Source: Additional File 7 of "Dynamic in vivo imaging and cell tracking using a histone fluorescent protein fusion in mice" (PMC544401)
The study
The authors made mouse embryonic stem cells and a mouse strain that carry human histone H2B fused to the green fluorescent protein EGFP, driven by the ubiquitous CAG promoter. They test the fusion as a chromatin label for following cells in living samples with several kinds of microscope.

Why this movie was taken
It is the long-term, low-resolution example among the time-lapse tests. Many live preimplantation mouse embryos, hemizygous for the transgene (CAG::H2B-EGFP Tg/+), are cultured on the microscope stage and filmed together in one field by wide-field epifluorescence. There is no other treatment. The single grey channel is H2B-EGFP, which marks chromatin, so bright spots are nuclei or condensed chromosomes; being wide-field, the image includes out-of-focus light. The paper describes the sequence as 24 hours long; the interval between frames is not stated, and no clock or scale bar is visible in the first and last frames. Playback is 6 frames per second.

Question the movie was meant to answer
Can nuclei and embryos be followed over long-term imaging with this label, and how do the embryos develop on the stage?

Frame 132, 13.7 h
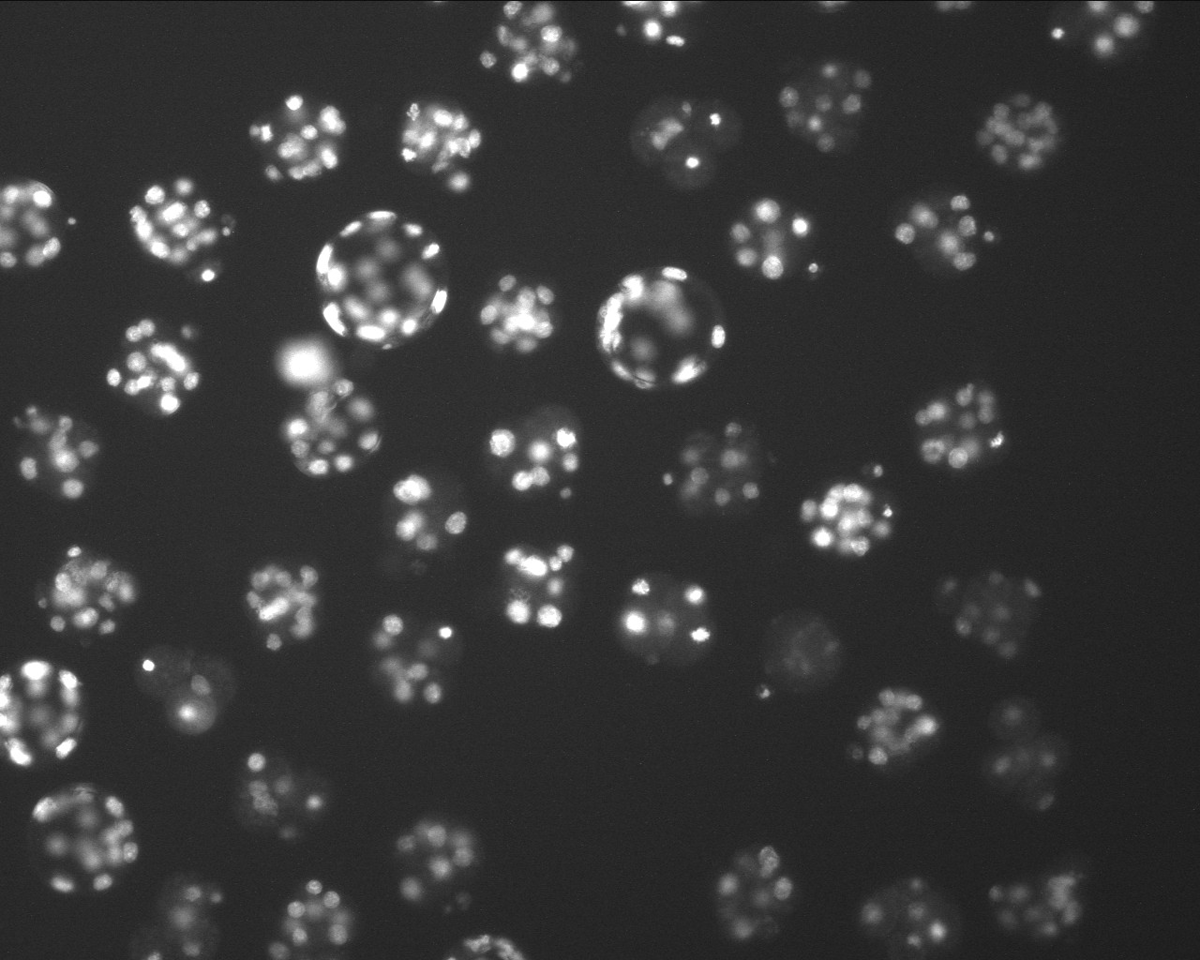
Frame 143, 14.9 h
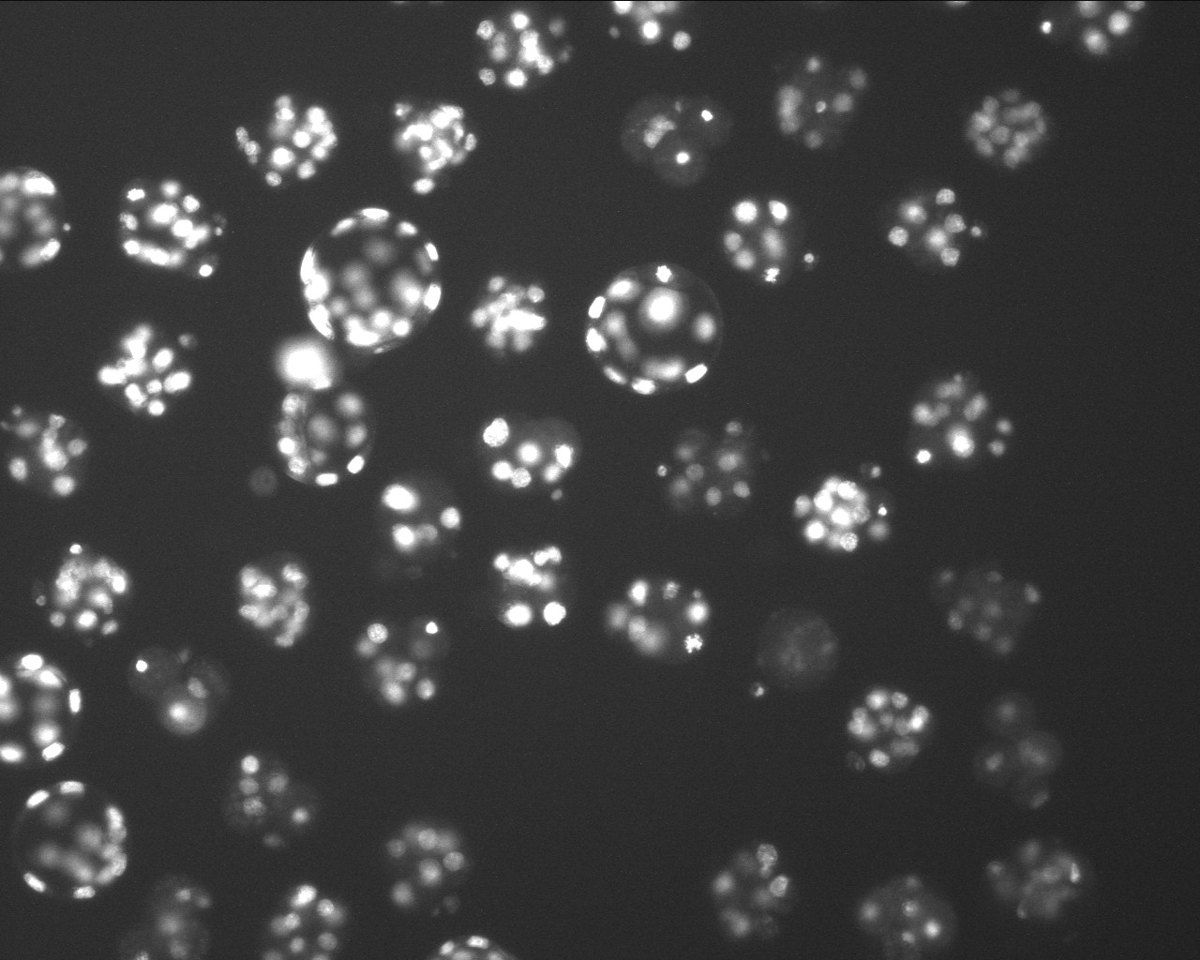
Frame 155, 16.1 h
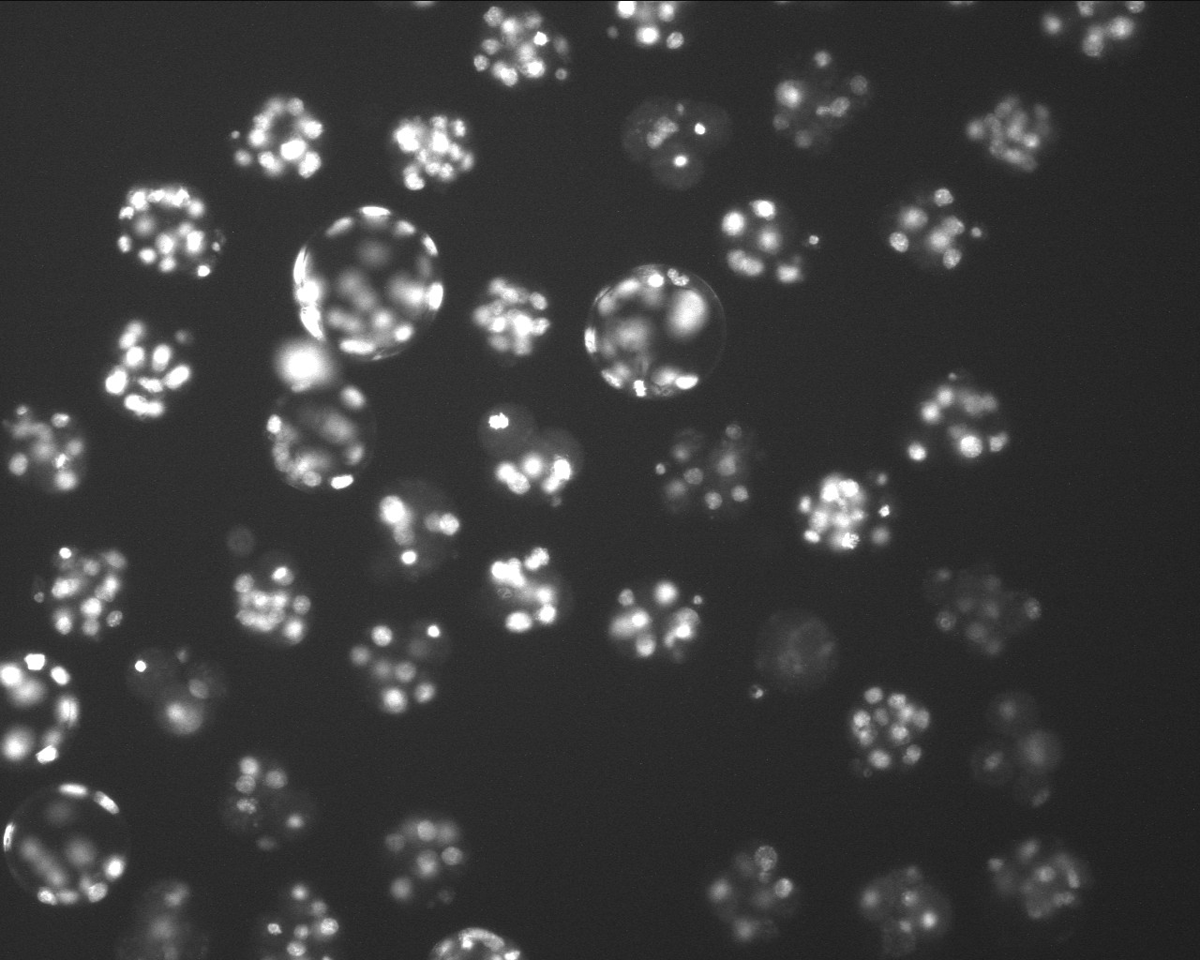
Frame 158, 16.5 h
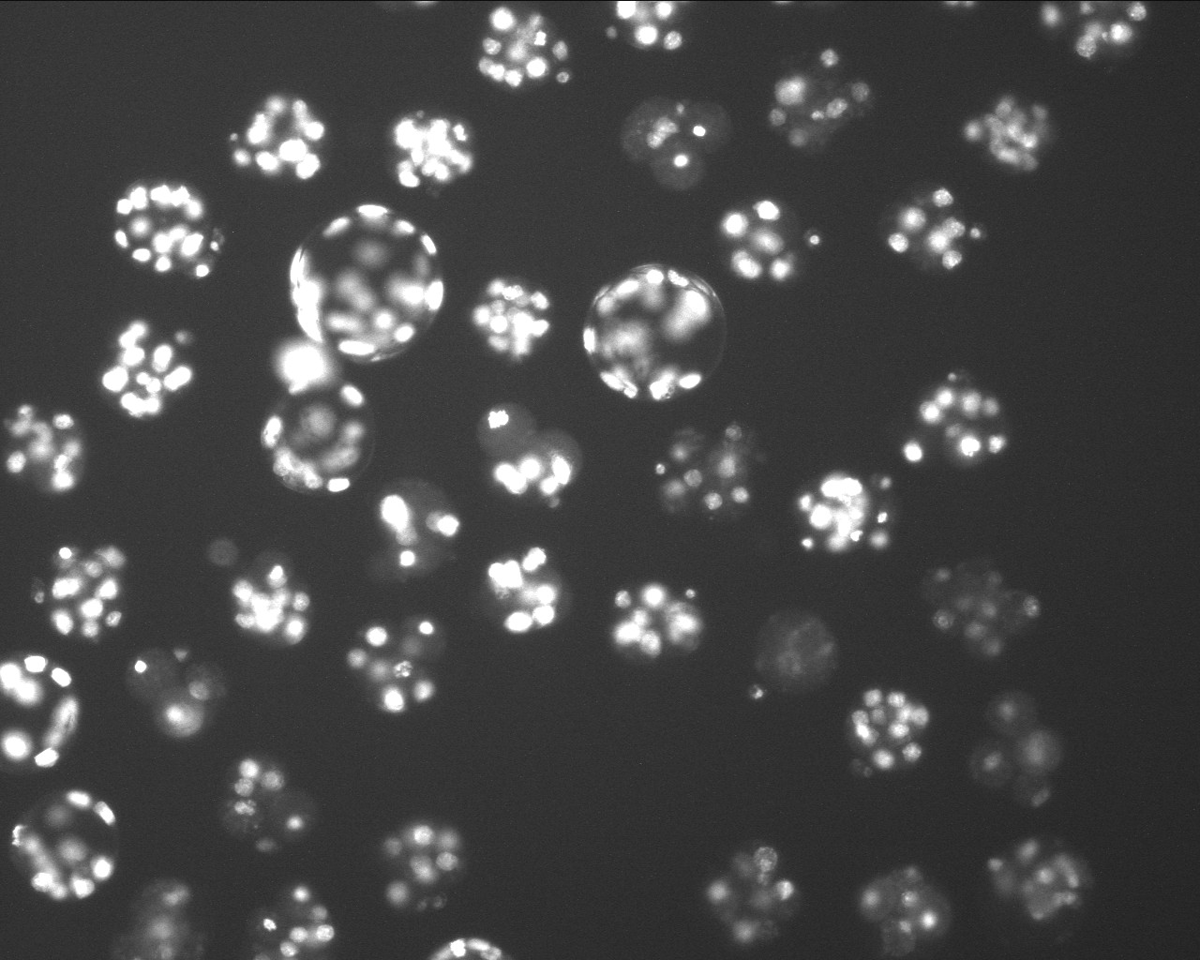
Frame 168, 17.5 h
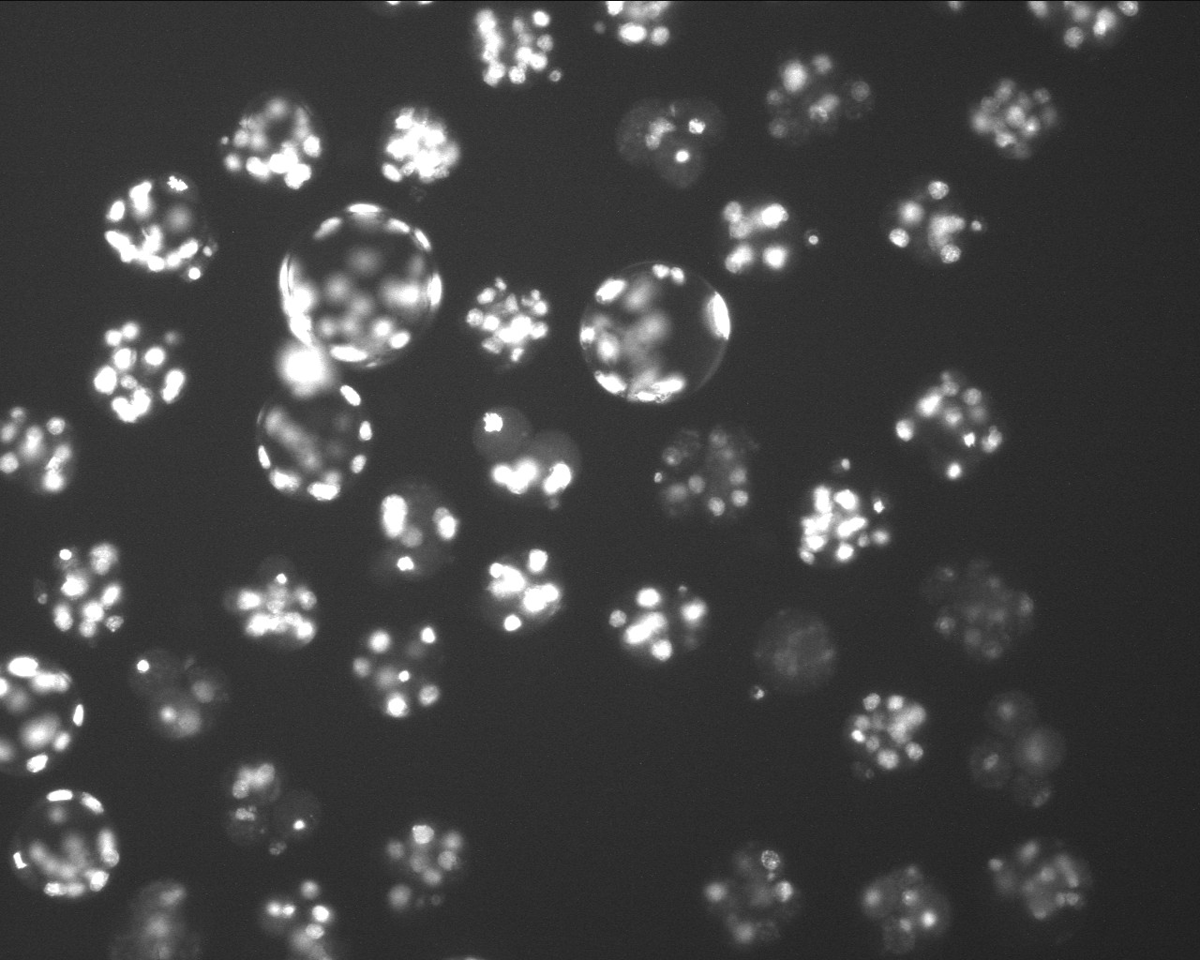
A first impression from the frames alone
Hours-long condensed chromatin ends in one larger mass as cytoplasmic H2B-EGFP haze fades. Seen: two blastomeres of one embryo hold compact chromatin in hazy, rounded cytoplasm (about 13.5-19 h and about 15-20 h). Each then shows a single larger chromatin body while its haze fades, and no separated sisters are visible. Established: histones not bound to chromatin can enter the cytoplasm when the nuclear envelope breaks down and are imported again when nuclei reform. Inference: this looks like mitotic slippage, which would give tetraploid blastomeres. Two cells of one embryo doing this suggests a shared defect (light damage, inherited aneuploidy or a spindle fault) rather than independent accidents.

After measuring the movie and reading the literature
Stalled embryo cells leave mitosis without visible division
In one slow mouse embryo, three of three cells that could be followed through a long stall in mitosis (three to six hours) ended with one chromatin body and no visible pair of daughters, though DNA content and hidden division could not be tested.

The tests that would prove slippage (DNA content, envelope and membrane markers, depth sections, an unlit control) cannot be run on this single-channel, single-plane, saturated movie. What follows is a confirmed behaviour with an inferred mechanism.

A dividing mouse blastomere condenses its chromosomes, loses its nuclear envelope and makes two nuclei within an hour or two: about 90 minutes from envelope breakdown to anaphase at the first cleavage. In a healthier embryo here, metaphase plates become daughter pairs within a few frames.

In the lagging embryo, three of three cells followed through a long stall do not. The right-hand cell shows a prophase nucleus at frame 129, then compact chromatin in a glowing round cell until about 183 (5.7 hours). The upper-left cell does the same from 145 to about 190 (4.7 hours), and a third from 180 to about 210 (3.2 hours). In the upper-left cell the glow is about 20 counts above background during the stall and 3-4 after, falling within an hour as the chromatin spreads. Its area goes from about 450 to 200-270 and back to 425-470 pixels: it regains its former size and is not shown to exceed it.

This fits histone released at envelope breakdown and re-imported later. Lysis is unlikely, because the chromatin re-expands and stays bright. Several findings count against pure slippage. The upper-left chromatin is two-lobed during exit and later sheds a smaller body; a dim blob lies beneath the right-hand nucleus. Failed anaphase or a hidden daughter remains possible. One cruder haze measure fell only partly after exit.

Of six more stalled cells picked by eye in three other slow embryos, one ended as a single larger body, one as two bodies in one apparent cell, and four had no clear outcome. With the main embryo that is four of nine, a selected set and not a rate. Stalls in four embryos make a defect private to one embryo less likely; light, culture and embryo quality are untested.

The paper's figure of this experiment marks only cavitating embryos, and the passages read say most embryos develop normally. Slippage is already reported by H2B imaging in 3 of 255 mouse trophectoderm divisions, and long leaky arrests follow nocodazole in early mouse embryos. What is left is a small new case: several cells of one slow, undrugged embryo leaving mitosis without visible daughters.

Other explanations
1. Anaphase without cytokinesis, or sisters that re-fuse: about 20%. For: two-lobed A (189-195), smaller body at 213-217, blob beneath B; in embryo E7 a cell compact from 53 becomes two bodies in one apparent cell with tiny specks at 69-74 and after. Against: no clear separated pair at the exit of A, B or C. Also yields a tetraploid cell.
2. Late division with a daughter hidden in depth: about 15%. For: one focal plane, saturated crowded nuclei, B and C beside others. Against: A is on the rim with one faint outline after exit; three cells would each need a hidden daughter.
3. Lysis or apoptosis: about 5%. For: compact bright chromatin for hours; a cell near (190,670) stays compact from 95 to 220, the last frame viewed. Against: A, B and C re-expand and stay bright. The total-fluorescence test named by the first reader could not be run.
4. Lamp flicker, focus, display: under 5%. Against: lamp-normalised haze with a cell edge, and cells changing at different times.
5. Shared inherited aneuploidy or spindle fault: a cause, not an outcome; untested, and disfavoured by stalls in three other slow embryos.

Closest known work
NEAREST: PMC7618924 (opened): H2B live imaging with slippage in 3 of 255 dividing mouse trophectoderm cells and 2 of 223 human divisions, presumed tetraploid. Same event and kind of label, same species. Left as new: only that it appears in three cells of one slow, undrugged, earlier-stage embryo, after 3-6 h stalls; a rate cannot be compared.
PMC10965688 (opened): mouse zygotes and 2-cell embryos; arrest up to 10 h in low nocodazole, with slow cyclin B loss likened to slippage. Drug-induced.
PMC3123354 (opened): checkpoint arrest of mouse embryos in nocodazole for about 3-5 h; normal anaphase about 90 min after envelope breakdown in the first cleavage. No spontaneous slippage in passages read.
PMC10620154 (opened): strong light prolongs mitosis in human cells; relevant to the light explanation, not embryos.
Abstract only: PMC6811537 (tetraploid mouse blastomeres), PMC6972754 (early segregation errors in H2B-imaged mouse embryos).

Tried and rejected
Circle-edge step fit locked onto nuclei outside arrest; only B's mid-arrest values used. Fixed-disc haze medians kept A raised after exit and were erratic for B; replaced by directional profiles, an analyst's choice that favours the reading and is supported by the images in a check. Fluorescence conservation not tested because cores saturate. Embryos E1, E2 and E5 were viewed but too crowded to call. A fourth compacting cell in the main embryo could not be followed. No field-wide count of arrests or of normal mitotic durations was made; normal timing rests on a few divisions in one embryo.

